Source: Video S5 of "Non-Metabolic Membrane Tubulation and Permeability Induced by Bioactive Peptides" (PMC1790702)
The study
The authors compare six basic peptides (penetratin, R9, RW9, RW16, RL16 and substance P) that differ in size, charge and amphipathicity, and test what each does to artificial lipid vesicles and to cultured cells.

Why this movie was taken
It belongs to the tests of plasma membrane permeability in living cells. MDCK cells expressing annexin 2-GFP are filmed by fluorescence microscopy on an inverted microscope, in a single greyscale panel where brighter means more annexin 2-GFP. Annexin 2 is a calcium-dependent membrane-binding protein, so its location serves as an indirect reporter of calcium inside the cell. A peptide is added to the cells; its name is cut off in the caption, but the text points to one of the two long amphipathic peptides, RW16 or RL16, probably at 10 µM. The moment of addition is not stated. The printed clock runs from 16:17:23 to 17:02:40, about 45 min over 359 frames (about 7.6 s apart on average). No scale bar is given.

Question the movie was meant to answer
Does the distribution of annexin 2-GFP in the cells change after the peptide is added, and if so when, where and in which cells?

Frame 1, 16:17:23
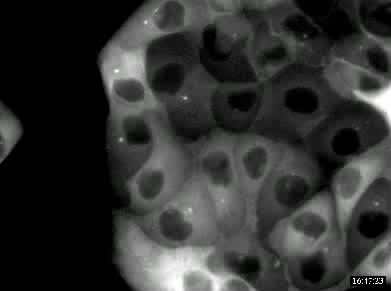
These MDCK cells form an epithelial island, joined to neighbours on most sides and ending at a free edge facing bare substrate. Each plasma membrane holds back a steep calcium gradient: roughly millimolar outside, about 100 nM in a resting cytosol, maintained by pumps and exchangers. Annexin 2 senses a breach of that barrier because calcium lets it bridge to acidic lipids such as phosphatidylserine and PI(4,5)P2 on the membrane's inner face; bound to S100A10, it needs much less calcium. If the amphipathic peptide makes the membrane leaky, calcium should enter and annexin 2-GFP should leave the cytosol for membranes, though release from internal stores could do the same.

For now the cells look largely at rest. Annexin 2-GFP fills the cytoplasm smoothly and is largely excluded from nuclei, as expected from its known nuclear export signal; the grey haze over nuclei in strong expressers is probably out-of-focus cytoplasm. Most borders show no enrichment, but a few cells in the upper part of the island have faintly outlined edges, perhaps a standing membrane-bound pool. Scattered bright puncta are probably endosomes. Brightness differs greatly between cells, most likely reflecting expression level rather than calcium, so each cell must be compared with itself.

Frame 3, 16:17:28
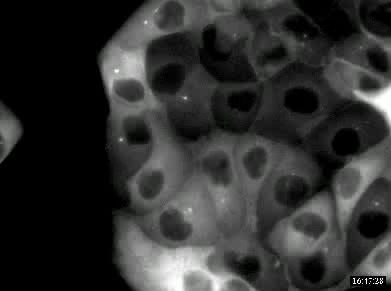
The cells hold their resting state over these five seconds. Annexin 2-GFP stays spread through the cytoplasm and out of the nuclei, no cell gains a bright rim or loses cytoplasmic signal, and the few cells with faint outlines look as they did before. The slightly crisper borders among the dim central cells are no larger than compression flicker, so they are not evidence of recruitment.

In other cells, a large calcium rise can drive annexins onto the plasma membrane within seconds to tens of seconds. The stillness therefore argues against a large calcium rise already under way, but it cannot exclude a small or very recent one, and the peptide may not yet have been added. The bright puncta also keep their places, so if they are endosomes, they are not being transported noticeably on this timescale. This short stretch serves mainly as a baseline for each cell.

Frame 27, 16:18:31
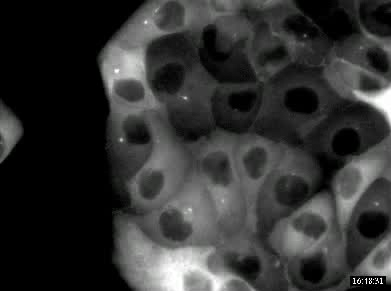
Resting calcium control appears to hold for another minute. Annexin 2-GFP remains spread through the cytoplasm and out of the nuclei, and no cell gains a lasting bright rim or loses cytoplasmic signal. Some borders among the dim upper cells look a little crisper now, but their cytoplasm does not dim in step, so I would not call this recruitment; slight focus or compression changes could explain it.

Over a full minute, sustained massive calcium entry would probably have shown itself, so either the peptide has not reached the cells or any leak is still within what pumps and exchangers can clear. Small or brief calcium rises could still go unseen with this indirect reporter. The cells also keep their outlines and neighbours, with no swelling or retraction to suggest osmotic damage.

Most bright puncta have barely moved, which weakens the earlier reading of them as freely trafficking endosomes; they may be tethered compartments or aggregates of the fusion protein.

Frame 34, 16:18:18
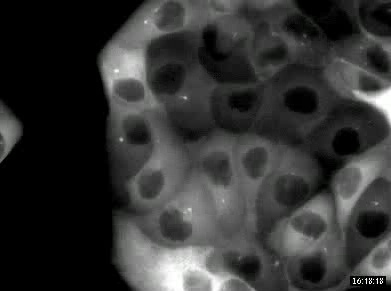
The cells still show no sign of a large calcium rise. Annexin 2-GFP remains spread through the cytoplasm and out of the nuclei, and no cell gains a bright rim or loses its cytoplasmic signal. A short disturbance does cross the whole island: from about 16:48:33 cells and nuclei brighten slightly together, and some eight seconds later all borders, nuclear edges and puncta soften at once. Annexin 2 leaving or joining membranes would change borders against cytoplasm, one cell at a time, so this is a shift of focus or stray light. Touching the dish to add the peptide could cause it, but that is a guess, since the movie marks no addition.

The island's free edge, cell contacts and nuclear outlines keep their places, and the main bright puncta stay put, so nothing suggests swelling, retraction or gross leakage of the fusion protein. Any peptide-induced leak is either absent or small enough for calcium pumps and exchangers to handle. The printed time reads 16:48:48, with blurred 4s resembling 1s, so this is about 17 s more of baseline.

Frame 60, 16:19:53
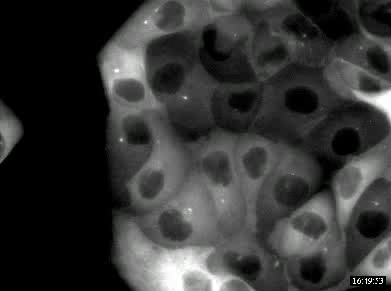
The cells still appear to keep calcium low: annexin 2-GFP remains mostly cytoplasmic and excluded from nuclei, and no cell shows clear transfer from cytoplasm to membrane over about 65 s, to 16:49:53. Borders among the dim upper cells sharpen again, but so do nuclear edges and the dark seams between central cells, while the cytoplasm holds its brightness. Recruitment should brighten membranes at the cytoplasm's expense, so this is better explained by focus settling after the brief disturbance than by annexin 2 moving.

The cells also keep their shapes, contacts and free edge, with no sign of swelling or loss of the fusion protein. About two and a half minutes into the movie, either the peptide has not acted yet or calcium clearance is matching any leak.

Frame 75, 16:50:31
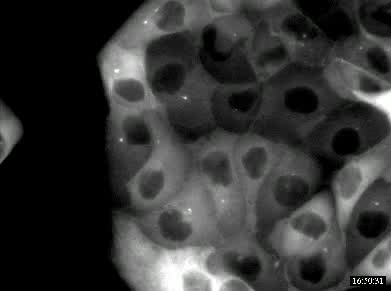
The cells still show no convincing calcium response over these 38 s. Annexin 2-GFP remains cytoplasmic and excluded from nuclei. The edges of a few upper cells, especially the pale cell beside the brightest one, look slightly crisper, but their cytoplasm does not dim measurably and puncta sharpen too, so focus or compression remains the simpler explanation. A small transfer to membrane would look similar at first, making these edges worth following. Contacts and nuclear shapes hold, so nothing suggests swelling or gross rupture; any leak is probably absent or within what calcium pumps and exchangers can clear.

The bright punctum in one dim central cell becomes more elongated, perhaps through slight movement or by resolving into neighbouring compartments.

The clock rolls over to 16:50 within this interval, which shows that the printed 16:17–16:19 is really 16:47–16:49 with blurred 4s. Frames are about 2.5 s apart, the movie lasts about 15 min, and this is roughly 3 min in.

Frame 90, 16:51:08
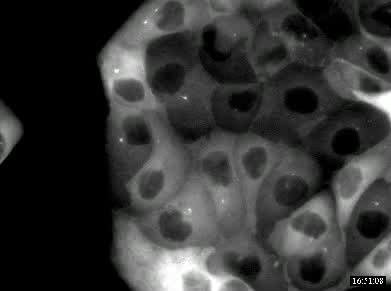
The cells keep calcium low through these 37 s, and the pale cell beside the brightest one does not depart from that. Its outline is no stronger than three minutes earlier and its cytoplasm keeps its brightness, so annexin 2-GFP is not being moved from one to the other. The edge that stands out there is best read as a standing membrane-bound pool, or an overlap with the very bright neighbour. A pool of that kind needs no calcium rise, since annexin 2 bound to S100A10 attaches to membrane at far lower calcium than annexin 2 alone (PMC3634455).

Elsewhere, annexin 2-GFP stays in the cytoplasm and out of nuclei, including in the cells around the dark gap. Shapes and contacts hold, so there is no sign of gross rupture. The peptide has either not acted yet, or any leak is cleared before this reporter can show it.

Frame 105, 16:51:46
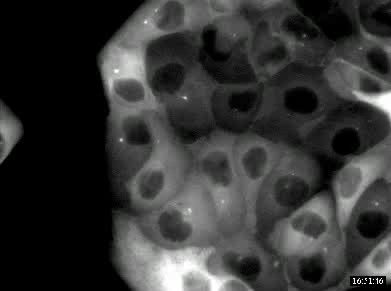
No calcium response appears over these 38 s. The pale cell beside the brightest one keeps the same edge and the same cytoplasmic brightness, as a standing membrane pool would. Some borders among the small upper cells look fine and continuous, but none gains clearly and the cytoplasm beside them does not darken, so annexin 2 is not measurably leaving the cytosol.

The cells in the lower and free-edge parts of the island also keep annexin 2-GFP cytoplasmic and outside nuclei, with puncta in place. Contacts and shapes hold, so there is no sign of gross rupture. Between four and five minutes in, any peptide-induced leak is either absent or fully offset by calcium pumps and exchangers.

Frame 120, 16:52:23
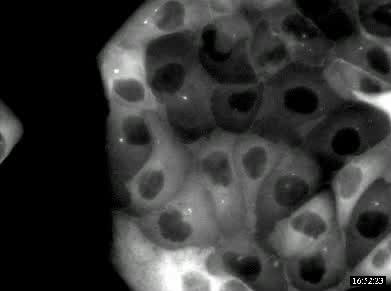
The island stays at rest over these 37 s. The pale cell beside the brightest one keeps its annexin 2-GFP outline, and the upper cells keep their fine borders, but no rim brightens further and no cytoplasm empties. In other cells, strong calcium entry drives annexins onto membranes quickly and usually keeps recruiting while the leak lasts. A static outline therefore fits a standing membrane pool that was there from the start better than a calcium rise in progress.

The mid-island cells also look at rest: annexin 2-GFP stays cytoplasmic and out of nuclei, and their slightly darker seams have no bright membrane line, so they are not recruitment. Puncta, contacts and the free edge hold. About five minutes in, the membrane barrier shows no gross failure.

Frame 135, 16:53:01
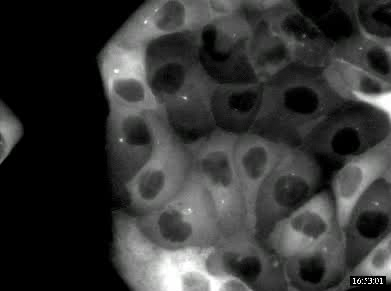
The cells still hold calcium low enough to keep annexin 2-GFP mostly in the cytoplasm, and no response develops over these 38 s. The pale cell beside the brightest one keeps its outlined edge, but its cytoplasm does not empty and the outline does not thicken. That makes a standing membrane pool a better explanation than ongoing calcium entry. The dim cells nearby also keep an even cytoplasm and sharply dark nuclei. A small spot where several of them meet looks slightly clearer, but it is too faint to count as local recruitment.

Steady nuclear exclusion adds little about calcium itself, but it suggests that the nuclear envelope and export remain intact. Contacts, puncta and the free edge also hold, so there is no sign of swelling or gross membrane rupture. At about five and a half minutes, either the peptide has not yet acted, or any leak remains too small for this indirect reporter to reveal.

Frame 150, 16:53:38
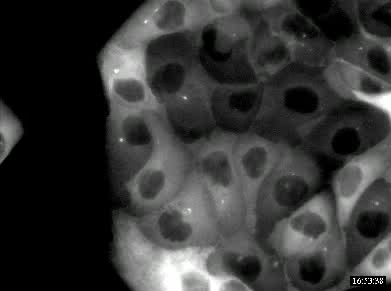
The island still keeps annexin 2-GFP in the cytoplasm. The pale cell beside the brightest one shows no redistribution: over these 37 s its edge and its cytoplasm hold the strength they have had since the first minutes, which again favours a standing membrane pool. The only place worth following is the border between the two small patchy cells nearby, which looks slightly stronger than it did early on. Its cytoplasm has not dimmed in step, so a small local binding of annexin 2 is possible but unproven.

The cells around the dark gap act as an internal comparison: their cytoplasm, nuclei and seams stay the same, with no bright membrane line. Just over six minutes in, there is no demonstrable calcium response. Stable contacts, nuclear shapes and cytoplasmic signal give no sign of swelling or loss of the fusion protein through a ruptured membrane.

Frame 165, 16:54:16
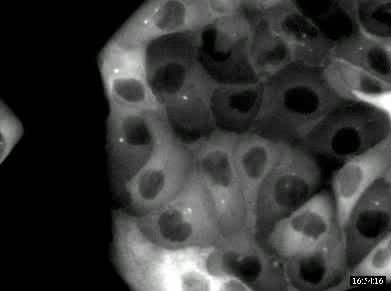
The island still shows no clear calcium response over these 38 s. The pale cell beside the brightest one keeps its annexin 2-GFP outline, and the small upper cells next to it keep fine, slightly beaded borders. None of these rims brightens progressively, and no cytoplasm empties in step. A small membrane-bound pool, standing or held by a slightly raised calcium level, would look the same.

The large dim cells beside them are informative because their weak cytoplasmic signal should make a new rim easy to see. None appears, and their nuclei remain sharply dark. The mid-island cells also keep their cytoplasmic brightness, which has not declined since the first minutes, so bleaching is not hiding a slow loss to the membrane.

Nearly seven minutes in, contacts and cell shapes also hold. Either no effective peptide dose has reached these membranes, or calcium pumps and exchangers are keeping up with any leak.

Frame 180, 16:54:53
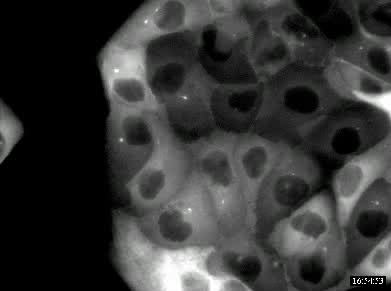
The island continues to hold annexin 2-GFP in the cytoplasm and outside nuclei, with no redistribution over these 37 s. The seam between two mid-island cells looks somewhat beaded and a fine line shows along one dim central cell, but neither is stronger than before, and the cytoplasm beside them keeps its brightness. A calcium rise should lower the cytosolic signal while borders gain as annexin 2 binds the inner membrane face, and neither half of that pairing is present.

The pale cell beside the brightest one keeps its outline without a clear gain. The dark gap between cells neither widens nor closes, and contacts and nuclear shapes hold. Seven and a half minutes in, any leak remains below what this reporter reveals, with no sign of rupture, swelling or loss of the fusion protein.

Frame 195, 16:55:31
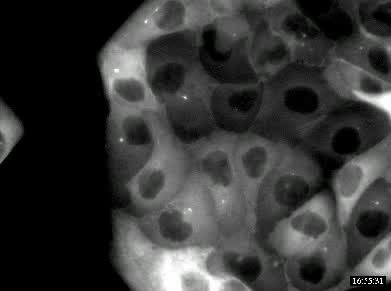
No calcium response builds over these 38 s. Annexin 2-GFP stays cytoplasmic and outside the nuclei, and the seam between the two mid-island cells, beaded before, looks smoother without becoming brighter. Calcium-driven recruitment would be expected to hold or grow while calcium stays high, so such fine changes of texture are not recruitment.

The one local difference is at the contact between the two large dim cells, where a diffuse pale band becomes a few fine streaks. These may be membrane folds or a slanting overlap between the cells, perhaps carrying some annexin 2, which can bind both acidic lipids and actin. The cytoplasm on either side does not empty and neither cell gains a continuous rim, so a slight change of focus or compression could equally have resolved structure already there.

About eight minutes in, steady contacts, nuclei and cytoplasmic signal still show no gross rupture. Any leak remains below what this reporter reveals.

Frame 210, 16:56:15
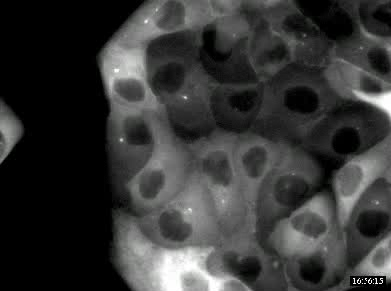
Nearly all cells still keep annexin 2-GFP in the cytoplasm and outside nuclei, about nine minutes in. Over these 44 s the contact between the small dim central cell and the cell above it does not strengthen, and the pale cell keeps the edge it has had throughout. The borders of the small patchy cell between them and the pale cell now stand slightly above their early level, most clearly on the side facing the other patchy cell. That could be the first trace of annexin 2 binding the inner membrane face in a modest calcium rise, but its cytoplasm has not dimmed, so it remains only a suspicion.

The fine streaks at the contact between the two large dim cells come and go, which argues against stable recruitment there. Mid-island cytoplasm keeps its brightness and gains no rims.

Contacts, nuclear outlines and the dark gap hold, so there is no rupture or swelling, and any leak is still within what the cells can clear.

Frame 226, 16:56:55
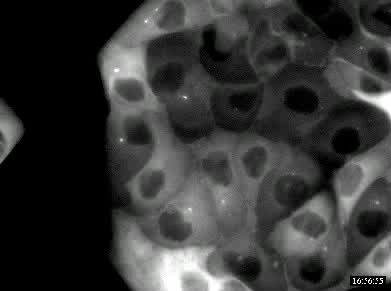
The small group of upper cells next to the pale cell now gives the best evidence so far of annexin 2 moving to the plasma membrane. Over these 40 s, the small patchy cell gains a finer, more continuous outline, clearest where it meets the large dim cell below and the pale cell. The line appears partway through and persists, and the pale cell keeps its sharp edge. Modest calcium entry or store release could hold annexin 2 on the inner membrane face here. The cytoplasm still does not clearly empty, so this remains a probable, weak response.

The cells around the dark gap serve as a comparison: their annexin 2-GFP stays cytoplasmic, no bright membrane line forms, and small changes in grain come and go. A general calcium rise is therefore unlikely; differences in peptide exposure or calcium clearance could explain a local one. Contacts and nuclear outlines hold, with no swelling or loss of cytoplasmic protein to suggest rupture.

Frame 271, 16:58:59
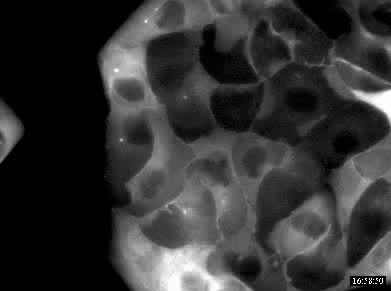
The island now shows a clear calcium-type response: cell after cell moves annexin 2-GFP from cytoplasm to plasma membrane over about two minutes (the clock reads 16:58:50). The small dim central cell starts losing cytoplasmic signal by about 16:57:15. Between 16:57:35 and 16:58:00 its nucleus fades from view, the nuclear edges of both large dim cells blur, and two cells across the dark gap lose contrast. The mid-island cell on the near side of the gap follows at about 16:58:05, then cells toward the free edge, one with bright, fold-like streaks. The pale cell responds at about 16:58:30, its edge brightening by more than half as its cytoplasm falls by a quarter. The large dim cells lose about a fifth to a quarter of their cytoplasmic signal but keep dark nuclear cores, so their recruitment is early but partial. The gap narrows, either because its cells spread or because annexin 2 now marks their thin edges.

Nuclei probably fade because the cytoplasm empties while annexin 2 coats membrane above and below them; leakage into nuclei is less likely but possible. The staggered onset suggests each cell crosses its own threshold as peptide-induced entry outruns calcium clearance, although store release or signalling between neighbours could contribute. Several free-edge cells and the isolated cell still exclude annexin 2 from nuclei. Fluorescence remains inside cells, arguing against gross rupture.

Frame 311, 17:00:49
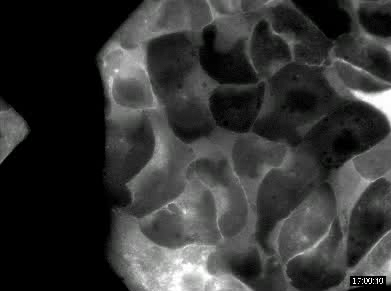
The calcium-type response now reaches almost the whole island (the clock reads 17:00:40). The bright cell at the foot of the dark gap loses its nuclear shadow around 16:59:35, within tens of seconds, as annexin 2-GFP gathers in a sharp rim and surface patches. Neighbouring mid-island cells and the dim free-edge cell follow, while the free-edge cell with the ringed nucleus gains a rim last and keeps some nuclear contrast. The isolated cell also responds, between about 16:59:10 and 16:59:45: its nucleus fades while its tip pushes outward by roughly a fifth of a nuclear length, perhaps by swelling or protrusion of the cortex. Without visible island contact, it points to direct peptide action rather than a signal passed only through junctions.

Several bright puncta fade, perhaps as their annexin 2 redistributes or they leave focus. The two large dim cells, which began with the first responders, go little further and keep blurred, dark nuclear cores. Small round dark spots appear in the lower one, the small dim central cell and a few other cells, and persist; they are probably vacuoles or swollen organelles, so ionic or osmotic stress may be starting. The dark gap narrows further. Fluorescence stays within cells, suggesting a leak that admits small ions without releasing large proteins.

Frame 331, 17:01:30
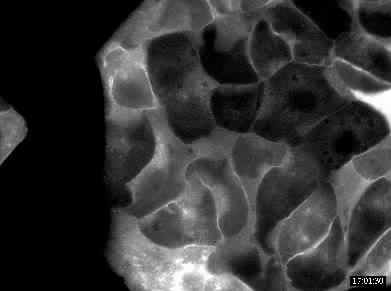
The calcium-type response has reached a sustained phase. Over these 50 s annexin 2-GFP stays on membranes in most of the island and recruitment mainly consolidates: the free-edge cell with the once-ringed nucleus gains a more continuous rim as its bright puncta fade, and several mid-island contacts become finer lines. A brief store release would probably have begun to reverse everywhere, so continued entry through a peptide-perturbed membrane, or failed clearance, seems likelier. One early responder across the gap does change: signal next to its nucleus brightens, so the blurred nucleus stands out dark again while its bright border stays. This may be annexin 2 on internal membranes, a partial fall in calcium, or a small focus shift.

The two large dim cells keep their partial response. A thin line sharpens along their shared contact, while the lower one keeps a plainly dark nucleus, so much of its annexin 2 is probably still cytoplasmic. More small dark spots become visible around that nucleus, though the first ones do not clearly enlarge, so any vacuole swelling is slow. The isolated cell's tip gives up about half of its advance and becomes blunt, perhaps early contraction. Retained fluorescence still argues against gross rupture.

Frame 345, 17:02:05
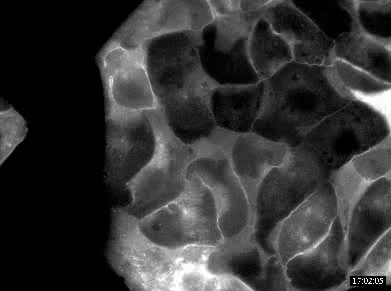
The island stays in its sustained calcium-type state. Over these 35 s, annexin 2-GFP remains on membranes, and rims keep their strength or gain. That continues to favour lasting calcium entry or failed clearance over a brief store release. The early responder across the gap keeps its blurred but darker nucleus, so the plateau is not equal in every cell.

In the two large dim cells, the line along their shared contact becomes clearer, and the upper cell's nucleus is more blurred than the lower one's, which stays plainly dark. The lower cell has therefore probably kept more annexin 2 in its cytoplasm, through less calcium entry or better clearance. Small dark spots persist without clear growth, so any vacuole swelling remains slow.

Among the upper cells, the wavy contact between the small patchy cell and the upper large dim cell, already a bright line, gains a row of small rounded loops along it. The membrane there may be folding or blebbing as the cortex responds to calcium. In cells perforated by a bacterial toxin, annexin 2 gathers with actin and septins in calcium-dependent surface knobs and loops during repair (PMC11387490), so a repair response is possible, though unproven here. Fluorescence is otherwise held inside the cells, arguing against gross rupture.

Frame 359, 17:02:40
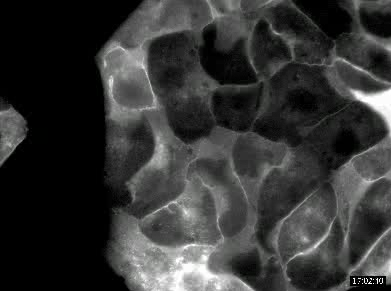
The island ends the movie in the same sustained calcium-type state. Over these last 35 s, annexin 2-GFP stays along contacts and surface membranes, and most responding cells still lack the sharp dark nucleus they had at rest. Annexin 2 binding to membranes is generally reversible when calcium falls, so this plateau suggests that calcium remains high, through continuing entry or failed clearance, although the reporter cannot separate the two. A few dim early responders show somewhat darker nuclei than at their peak, with rims unchanged, so a slight return or binding to internal membranes is possible there.

The lower large dim cell keeps a plainly dark nucleus, so it remains one of the weakest responders although it started early. Its small dark spots persist without clear growth, and the looped upper contact develops no further, so neither supports advancing vacuole swelling or blebbing.

Taken together, annexin 2 redistributed clearly only after about ten minutes, then cell by cell through most of the island within about four minutes. That fits peptide-induced calcium entry without gross rupture, since GFP fluorescence stays inside the cells, but without the addition time the peptide's true lag is unknown.

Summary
Annexin 2 acts as an indirect calcium sensor in these MDCK cells. With calcium low it stays mostly cytoplasmic and outside nuclei; when calcium rises it can bind acidic lipids on the inner face of membranes. The first printed time is 16:47:23, with blurred 4s resembling 1s, so the movie lasts about 15 min.

For about nine minutes the island kept its resting pattern; the pale cell's bright edge was there from the start and did not change. Borders of one small patchy upper cell strengthened slightly by 16:56:55. From about 16:57:15 the small dim central cell lost cytoplasmic signal, and by 16:58:00 it, the two large dim cells and two cells across the dark gap were losing nuclear contrast. Mid-island cells, the pale cell and free-edge cells followed at different times, and the isolated cell responded at about 16:59:35. Most cells had responded by about 17:00:40, and the new pattern largely persisted to 17:02:40. This fits calcium entering faster than pumps and exchangers clear it, though store release could contribute. Retained fluorescence argues against gross rupture.

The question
Yes: annexin 2-GFP redistributes from cytoplasm to cell borders and, probably, the membranes above and below nuclei. The clear change starts between about 16:57:15 and 16:58:00, some 10 min into the movie. It begins in dim central cells and cells around the gap, spreads unevenly to most of the island and the isolated cell, and stays partial in the two large dim cells, which are early, not late. Comparing 16:56:55 with 16:58:50 and 17:02:40 shows it best.

The movie answers where and in which cells clearly, but when only partly, because the addition time is unknown. A brief field-wide focus and brightness disturbance at about 16:48:33–16:48:48 might mark the addition, which would make the lag roughly nine minutes, but this is a guess. There is no untreated control and no direct calcium measurement, so peptide-induced entry remains an inference.

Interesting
1. Neighbouring cells respond at different times, and the isolated cell responds too, its tip pushing out as its nucleus fades and later partly drawing back. Each cell may cross its own threshold of leak against clearance. The stagger is clear, its cause uncertain. Imaging a calcium dye, annexin 2 and labelled peptide together, with and without external calcium or gap-junction blockers, would test this.

2. The two large dim cells start early but respond only partly, and small dark spots develop, most plainly in the lower one and also in some other cells. They may reach a lower calcium level or clear it better, and the spots may be swollen organelles. The early, partial response is measurable, but weak expression makes recruitment hard to judge and the spots are unidentified. Calcium imaging and organelle or fluid-phase markers would help.

3. Recruitment is uneven: some contacts become bright lines, one turns wavy and then looped, and nuclei fade from view. In a few dim cells the nucleus darkens again while the rim stays. Annexin 2 may favour particular lipid or actin domains or internal membranes, or edge-on membranes may simply look brighter. The pattern is clear, the explanation tentative. Confocal sections with PI(4,5)P2, actin and nuclear markers would separate these and check for nuclear entry.

